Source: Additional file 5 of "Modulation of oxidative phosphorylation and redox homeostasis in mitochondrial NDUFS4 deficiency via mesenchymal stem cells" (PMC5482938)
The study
The authors grow fibroblasts lacking NDUFS4, a subunit of mitochondrial complex I, together with bone marrow-derived mesenchymal stem cells (MSCs) of the same species, and examine interactions between the two cell types, mitochondria, reactive oxygen species and complex I.

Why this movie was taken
It is a live recording of labelled co-cultures. By its caption it shows an NDUFS4-deficient human fibroblast (patient skin cells) with human MSCs. Red is Cox8a-RFP, marking fibroblast mitochondria; green is Cox8a-GFP, marking mitochondria of MSC origin. One panel, both colours merged; no clock or scale bar is visible in the frames checked. The methods give one image every 30 s for 8 min, but the file has 25 frames, so the exact timing is unsure. The caption mentions an MSC, yet no whole green-labelled cell is obvious in the first and last frames, so a swap with Additional file 4 (the mouse version) cannot be excluded.

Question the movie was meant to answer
Where is the green label relative to the red-labelled fibroblast, and do the position and shape of red and green mitochondria change over minutes?

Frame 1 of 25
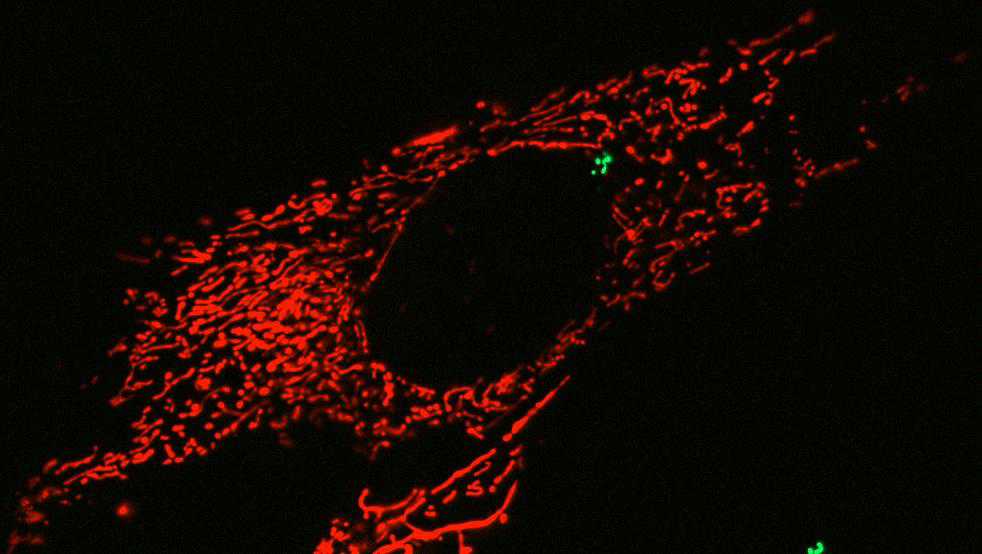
By its caption, this human fibroblast lacks NDUFS4, an accessory subunit that helps assemble and stabilise complex I, the enzyme that passes electrons from NADH into the respiratory chain and pumps protons. In other work, its loss loosens the enzyme's NADH-oxidising module and lowers activity (PMC10897435), and can raise reactive oxygen species. Also in other work, MSCs hand mitochondria to stressed neighbours through nanotubes, vesicles and other routes (PMC11127344). The experiment asks whether that happens here, using the Cox8a targeting sequence to send RFP into fibroblast mitochondria and GFP into those of MSC origin.

The fibroblast is spread and elongated, and its mitochondria crowd around a large unlabelled oval, almost certainly the nucleus. On one side they pack into a dense field of short rods and threads lying roughly along the cell axis, probably following microtubules; on the other they are sparser, with more dots and curls. A neighbouring RFP-labelled cell, or another part of this one, holds longer, thicker tubules, so mitochondrial shape is not uniform.

Cox8a-GFP marks only a tight cluster of round grains at the nuclear margin and a second clump well outside the fibroblast's mitochondrial field; no whole MSC is visible. The juxtanuclear cluster overlies the fibroblast and shows no obvious RFP overlap, so its mitochondria seem unfused. A single image cannot tell internalised mitochondria from vesicle-enclosed fragments or debris on the surface.

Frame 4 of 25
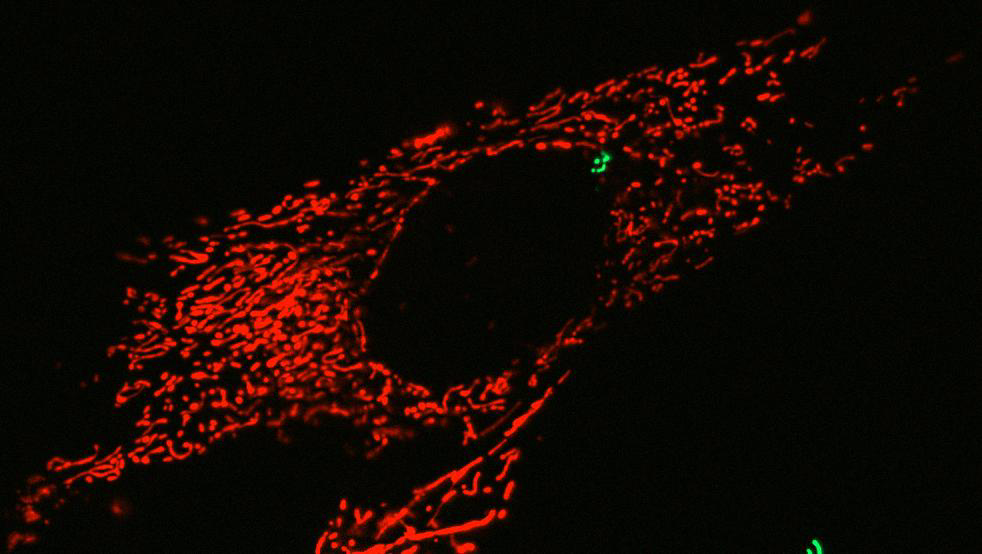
The fibroblast keeps its mitochondria in place overall while remodelling them locally. The dense field beside the nucleus holds its layout, with rods shifting by little more than their own length, as expected of organelles mostly tethered to the cytoskeleton with brief motor-driven moves. Some longer threads, along the nuclear edge near the GFP grains and in the sparse arm, now read as short segments and dots. That could be Drp1-driven fission, but thinning or slipping out of focus would look alike. By the third frame a short branched tubule appears on the cell's lower margin, so remodelling is not one-way.

The clearest apparent division is in the neighbouring RFP-labelled network: its thick tubule parts from its upturned end, which stays nearby as a separate rod beside a rounded piece. That network also loses its hooked end.

The juxtanuclear Cox8a-GFP grains barely move, only regrouping within their cluster, so they are probably confined or anchored, still without clear RFP overlap. The distant GFP clump resolves into a curved rod and a shorter piece beside it, shapes that favour mitochondria over debris, though the field edge cuts them off.

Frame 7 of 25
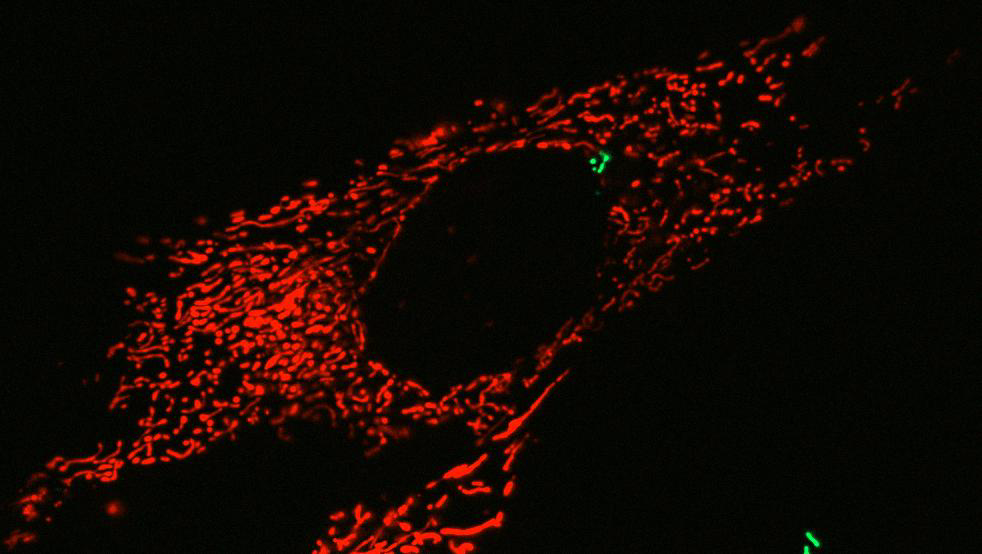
The clearest remodelling is in the neighbouring RFP-labelled network, where long tubules give way to shorter, thicker pieces. The tubule running toward the fibroblast's nucleus first shows a gap, then leaves a stout segment with a swollen middle. The thick tubule below it breaks across its length: its rear part gives way to short curved rods and dots, while its front part persists as one thick rod that kinks and straightens again. Drp1-driven fission with recoil of the cut ends would fit, and so would a change in tension or focus. Imaging light can also fragment mitochondria, so complex I deficiency need not be the cause. In the fibroblast's dense field, rods only shuffle and bend locally, so the cell-wide layout holds.

The distant Cox8a-GFP rod straightens and shifts further into view, with the shorter piece still at the field edge. That flexibility strengthens the case for a mitochondrion, possibly in an MSC outside the field. The juxtanuclear GFP cluster stays put as its grains realign, some now resembling a short rod, though touching grains would look the same. It still shows no clear mixing with RFP.

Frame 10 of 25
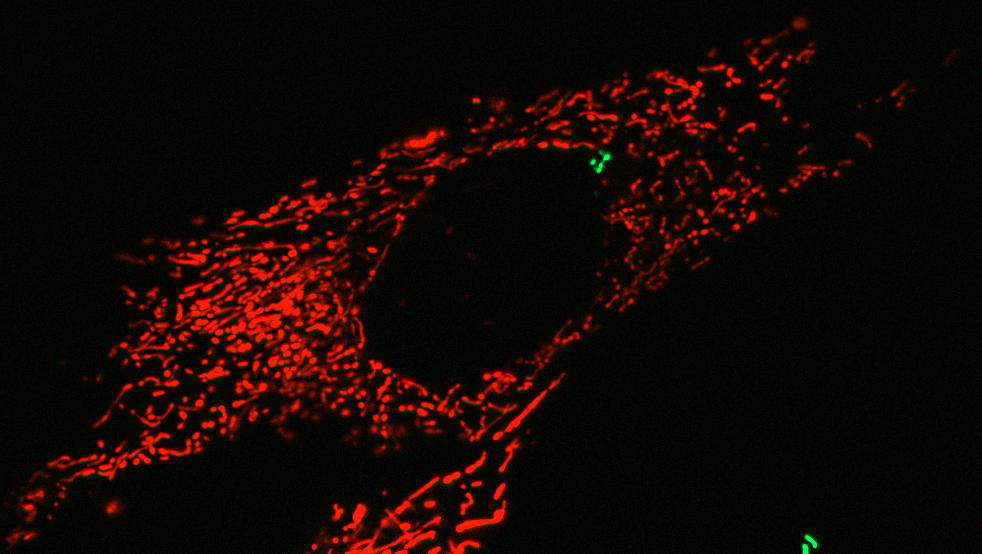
Both RFP-labelled networks now show shortening and lengthening side by side, which fits ongoing fission and fusion better than steady, one-way fragmentation. In the neighbouring network, the stout segment with the swollen middle first becomes beaded, then reads as a row of short aligned rods, as if the tubule constricted and divided. Just behind it on the same line, a short piece becomes a long, straight tubule, by end-to-end fusion, stretching or sliding into focus. The fibroblast does something similar at the outer edge of its dense field, where a long thread replaces short curls. If these threads are real fusions, loss of NDUFS4 has not abolished the process, though the images cannot show matrix mixing.

The juxtanuclear Cox8a-GFP cluster keeps its place while RFP mitochondria nearby rearrange, supporting confinement without visible RFP fusion. Inside it one small grain comes up against the end of the short rod and is no longer separate, by contact or by fusion between GFP-labelled pieces. The distant GFP rod bends again, the flexibility expected of a mitochondrion.

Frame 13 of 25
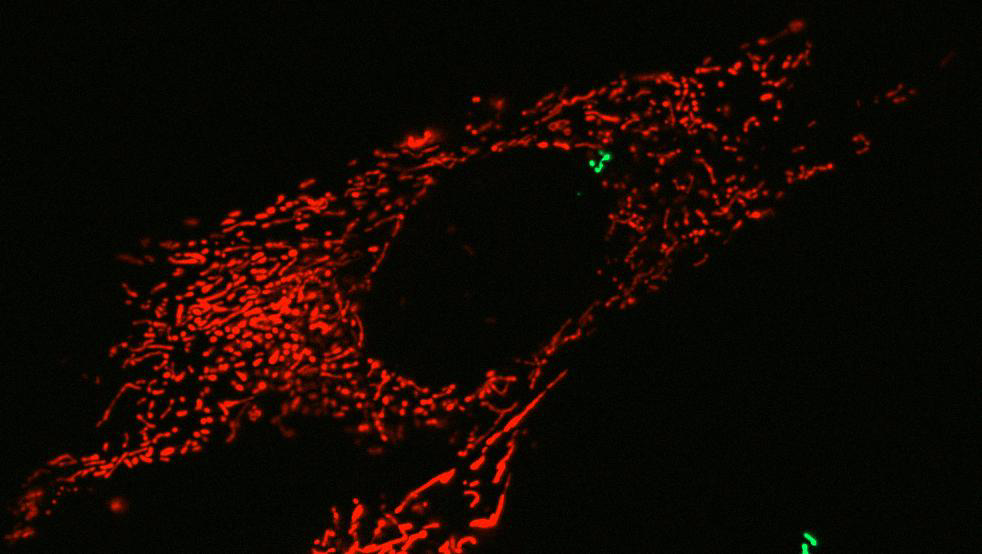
The neighbouring RFP-labelled network now shifts toward joining. The long tubule meets the nearest of the short rods left by the apparent division, and the two stay continuous with a swollen leading end. Beside it, a row of separate pieces gives way to longer strands. Mitofusin/OPA1-driven fusion would explain this, but simple end-to-end contact could look the same. The fibroblast shows the opposite locally: the lower part of its nuclear-edge thread breaks up into faint curls and does not recover, through fission or by slipping out of focus. Its dense field only shuffles, so the balance of fission and fusion is probably set locally.

The main juxtanuclear Cox8a-GFP cluster stays anchored. Its grains close briefly into one hooked chain, then the outermost grain parts from the chain again, without visible RFP mixing. A faint GFP dot that has lain beside the cluster shifts abruptly over the nuclear area, then stops. If this is one particle, probably a small fragment or vesicle above or below the nucleus, not all the MSC-derived material is equally confined.

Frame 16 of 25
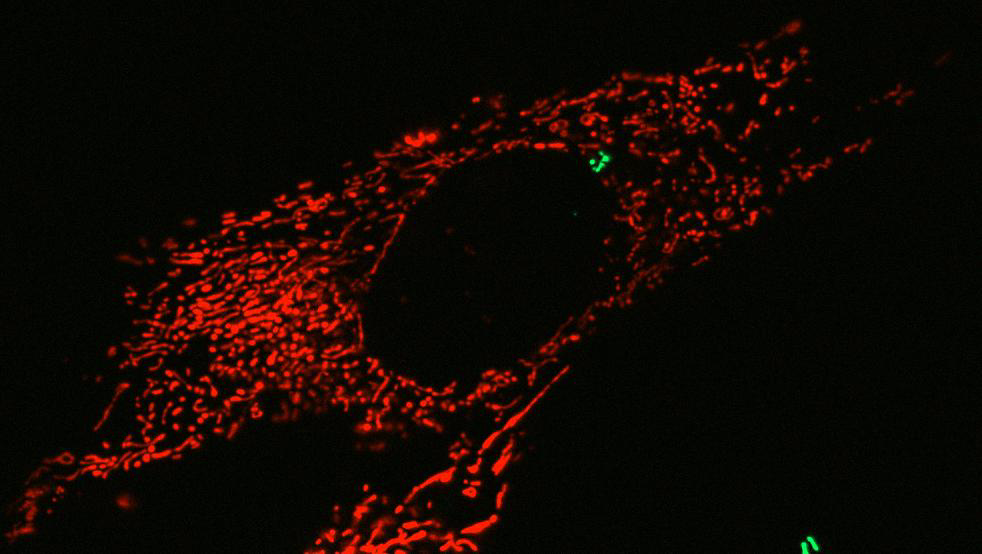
Local fission–fusion balance in the fibroblast now tips the other way along one stretch. A beaded, interrupted mitochondrion on the nuclear margin beside the dense field becomes a nearly continuous, straight thread, through end-to-end fusion or stretching that smooths out the beads. The dense field otherwise keeps its alignment. The neighbouring RFP-labelled network keeps its long tubule. Beside it, an upper strand and the thick tubule below meet end to end, read as one for a frame, then part into stout pieces, more like brief contact or a failed joining than lasting fusion. A small hook compacts into a ring-like body. Joining and parting thus still appear side by side, although focus could mimic either. Rings are known from oxidative stress elsewhere; a few here do not prove it.

The juxtanuclear Cox8a-GFP chain holds together while the outermost grain stays apart and a small grain re-emerges at the chain's end, without visible RFP mixing. That small piece was therefore probably touching rather than fused. The faint GFP dot did not stop: it jumps again over the nuclear area, so it is probably loosely held. The distant GFP mitochondria read as two roughly parallel rods, remaining flexible.

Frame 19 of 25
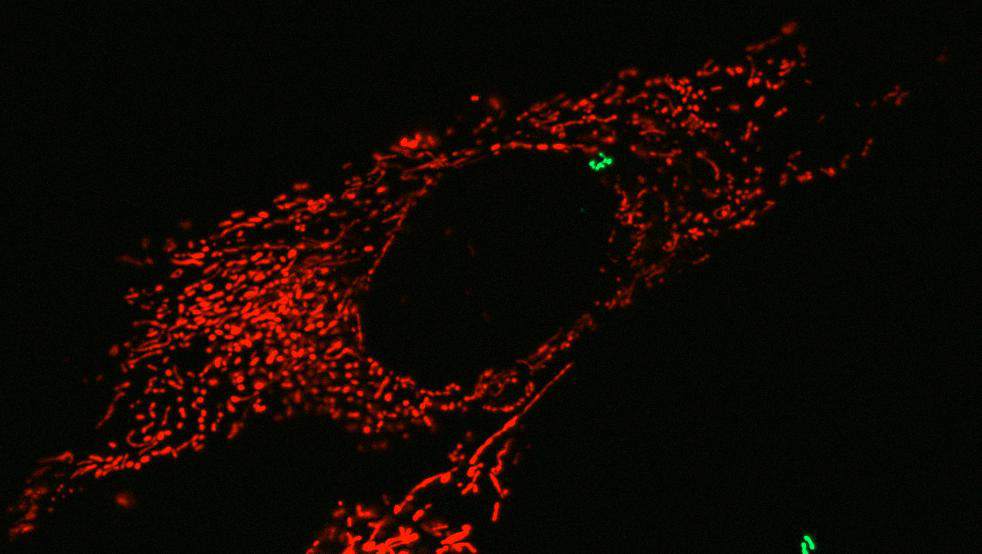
The fibroblast's mitochondria now look shorter and more beaded across much of the cell, so the balance may be tilting toward fission. In the dense field, long rods drop by about a third over these frames as round grains replace them, mostly toward its lower side, while the aligned layout holds. The straight thread on the nuclear margin stays smooth for two frames and then turns beaded in the latest one; a sudden, uniform change of this kind suits pearling or focus better than division. A slight focus shift is an alternative for the grains too, because blurred ones along the lower margin sharpen at the same time. Imaging stress could also contribute.

The neighbouring RFP-labelled network is mixed: two stout pieces beside its long tubule are replaced by a longer, thinner strand, whose lower end then parts again, and the ring-like body opens into a small fork, so it was probably a folded tubule rather than a stable ring.

The juxtanuclear Cox8a-GFP grains regroup into one hooked chain in the same place, still without visible RFP mixing, which supports loosely linked grains held together. The distant GFP rods stay side by side and bend.

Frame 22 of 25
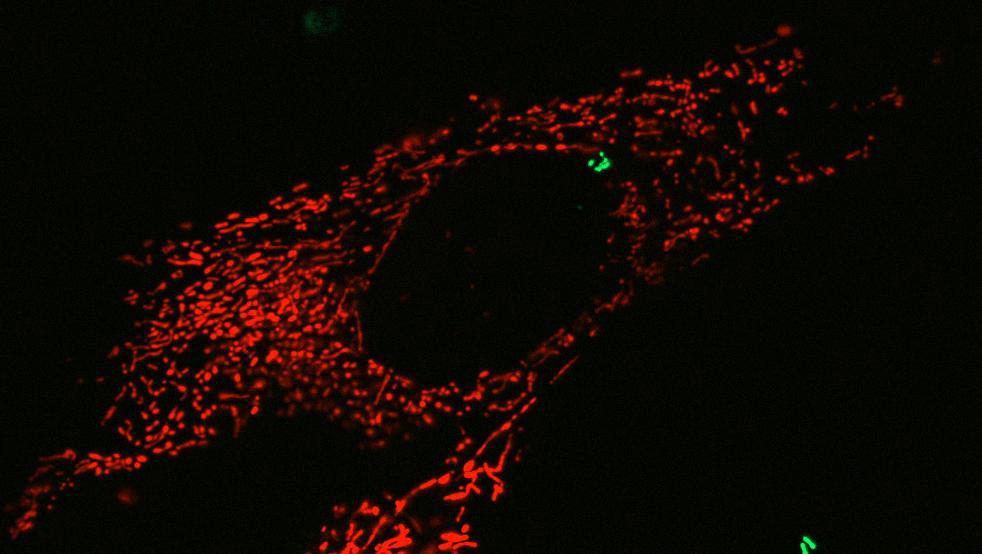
In the neighbouring RFP-labelled network, the straight tubule that reaches farthest along the fibroblast's edge dims and beads, then a clear gap leaves its tip separate from the shaft. A narrow gap already set off a short tip piece here in several earlier frames, so two abutting mitochondria pulling apart is as likely as fission of one stretched tubule, and a thin bridge could persist below detection. The other long tubule, formed earlier by apparent joining, persists. Between the two, tubules bend and bunch into a kinked, forked cluster, probably under changing motor pull or tension.

The fibroblast's dense field keeps its mix of grains and rods. The grains do not visibly spread further, but they do not lengthen back either, and the long thread once seen on the nuclear edge near the GFP grains is a row of separate beads. The lower margin blurs again, so focus may explain that strip, but not the shorter mitochondria across the cell; net fission remains likely. In uncoupled cells, mitochondria can also shorten into spheroids without dividing (PMC5762872). The thread on the nuclear margin is nearly smooth again, so its beading was reversible. One stout rod below the nucleus becomes longer and thinner, more like stretching than fusion.

The juxtanuclear Cox8a-GFP chain first stays linked, then the outermost grain detaches while the others pack closely, still without visible RFP mixing. The distant GFP rods touch, then splay apart, and the faint GFP dot now holds still. A faint, diffuse GFP patch appears outside the fibroblast only in the latest frame, perhaps drifting MSC-derived material above focus; it is not evidence of transfer.

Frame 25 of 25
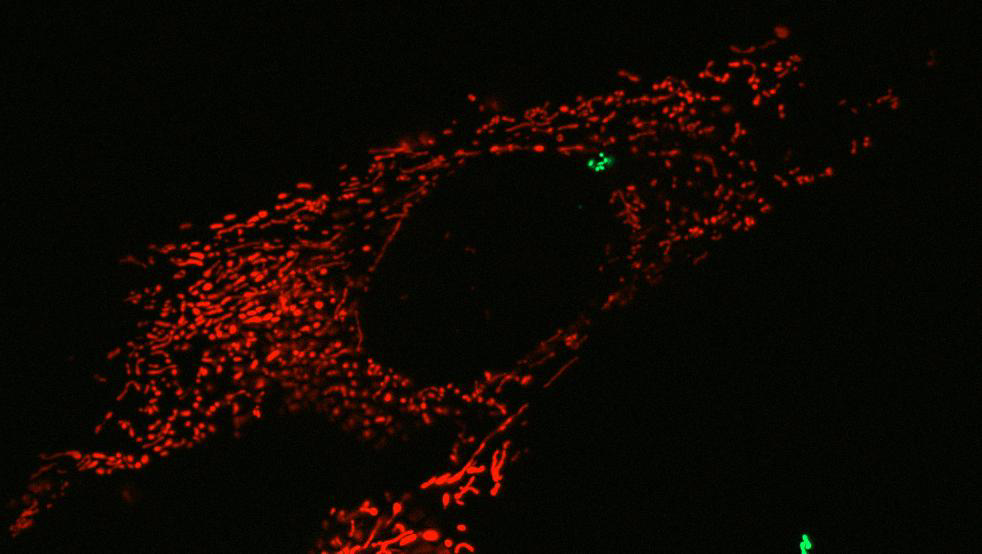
The neighbouring RFP-labelled network joins before it parts again. The long tubule, the stout pieces at its leading end and part of the kinked cluster line up with the straight shaft into one nearly continuous strand, then in the latest frame a gap cuts this strand off from the thick tubules behind, where some swollen, rounded pieces now lie. Fusion followed by Drp1-driven scission would fit, and so would contact and sliding. A stout rod meanwhile leaves the fork, touches it again and leaves once more, which looks like contact rather than fusion. The gap to the separated tip does not widen: the shaft end and the facing end of the tip shift back by similar amounts, so the row probably slides or contracts together instead of recoiling from a cut.

In the fibroblast, the rod that stretched below the nucleus shortens and curls within a frame, so that lengthening was transient, perhaps only a tilt into focus. The dense field keeps its layout but not its first shapes: across the cell, RFP-labelled mitochondria now form roughly 15–30% more separate pieces than at the start, with roughly a quarter to a half fewer long ones. Fission, or shortening in place, has therefore outweighed fusion. RFP brightness has fallen by about a quarter, so light stress is a real candidate.

The juxtanuclear Cox8a-GFP grains loosen again in place, with one side growing hazy as if leaving the focal plane, and still show no visible RFP mixing. The distant GFP rods close into a compact, bent form. The diffuse GFP patch vanishes at once, consistent with drifting material. Over the movie the MSC-derived grains stay confined, with neither transfer nor fusion with RFP-labelled mitochondria seen.

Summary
The NDUFS4-deficient fibroblast keeps its mitochondria in a stable cell-wide layout, probably tethered along the cytoskeleton, while single organelles bend, bead, separate and meet. Timing is uncertain: at 30 s per image, 25 frames span 12 min, not the stated 8, so I cite frames. From frames 1 to 7, the neighbouring RFP-labelled network, perhaps part of the same cell, loses long tubules to shorter, thicker pieces. By frame 13 a long tubule forms there by apparent end-to-end joining. A different, straight tubule loses its tip at frame 22, the joined tubule and that shaft line up into one strand by 24, and the strand is cut off behind at 25. In the fibroblast, events also run both ways, but they do not cancel out: from frame 1 to 25 the number of separate RFP-labelled pieces rises by roughly 15–30% and long ones fall by roughly a quarter to a half, gradually and without reverting. Fission therefore probably outweighed fusion, though mitochondria can also shorten without dividing (PMC5762872). RFP dims by about a quarter meanwhile, and strong illumination rounds mitochondria in other work (PMC8161535), so imaging stress is as good a cause as complex I deficiency. The Cox8a-GFP grains beside the nucleus only regroup in place, whereas the distant GFP-labelled rods bend and change arrangement.

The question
The movie answers this partly. One GFP-labelled cluster overlies the fibroblast at its nuclear margin in every frame, and a second lies well outside its mitochondrial field. The juxtanuclear grains hold position but rearrange (loose in frame 1, briefly one hooked chain in 12 and again in 19, loose in 25). A faint GFP particle nearby shifts over the nuclear area in frames 12 and 15, then settles from 18. RFP-labelled mitochondria clearly change shape and local position (1, 7, 13, 19, 25). I see no RFP–GFP mixing, arrival or transfer; the group reports transfer from MSCs to NDUFS4-deficient fibroblasts (PMC9205113), but this movie does not catch it happening. A single plane cannot show whether the grains are inside the cell. The companion recording, captioned as mouse, shows an extensive GFP-labelled network beside the fibroblast, which suits this movie's caption at least as well, so a file swap is a real possibility and the species stays unconfirmed.

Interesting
1. The fibroblast's mitochondria shorten progressively while their layout holds. In the companion recording RFP brightness stays steady and the number of RFP-labelled pieces does not rise, which would fit light dose as the driver here, although the cells differ. I am fairly sure of the shortening, not the cause. Test with lower exposure, NDUFS4-rescued and control fibroblasts, a potential reporter and Drp1 inhibition.

2. A fibroblast mitochondrion on the nuclear margin beside the dense field is nearly smooth in frame 1, interrupted in 10–13, smooth in 16–18, beaded in 19, and smooth again in 20 and 23–25. The brief beading could be reversible pearling, which calcium or membrane tension can drive (PMC13627768), while the longer interruption could be division and rejoining. Confidence is moderate, because focus could mimic it. Test with fast z-stacks and a matrix calcium reporter.

3. Mitochondria at the tip of the sparse arm creep toward the nucleus from frame 1 to 25, beyond the field's drift, while the GFP cluster stays put. This could be arm retraction or retrograde transport. I am fairly sure of the motion, not the cause. Test with a membrane marker and labelled microtubules.

4. The juxtanuclear GFP grains stay bright, confined and apparently unfused with RFP mitochondria. They may sit in a vesicle; since GFP dims in acid, a strongly acidic lysosome is less likely. Confidence is low. Test with LAMP1 and outer-membrane markers, a pH-sensitive mitochondrial reporter, and correlative electron microscopy.

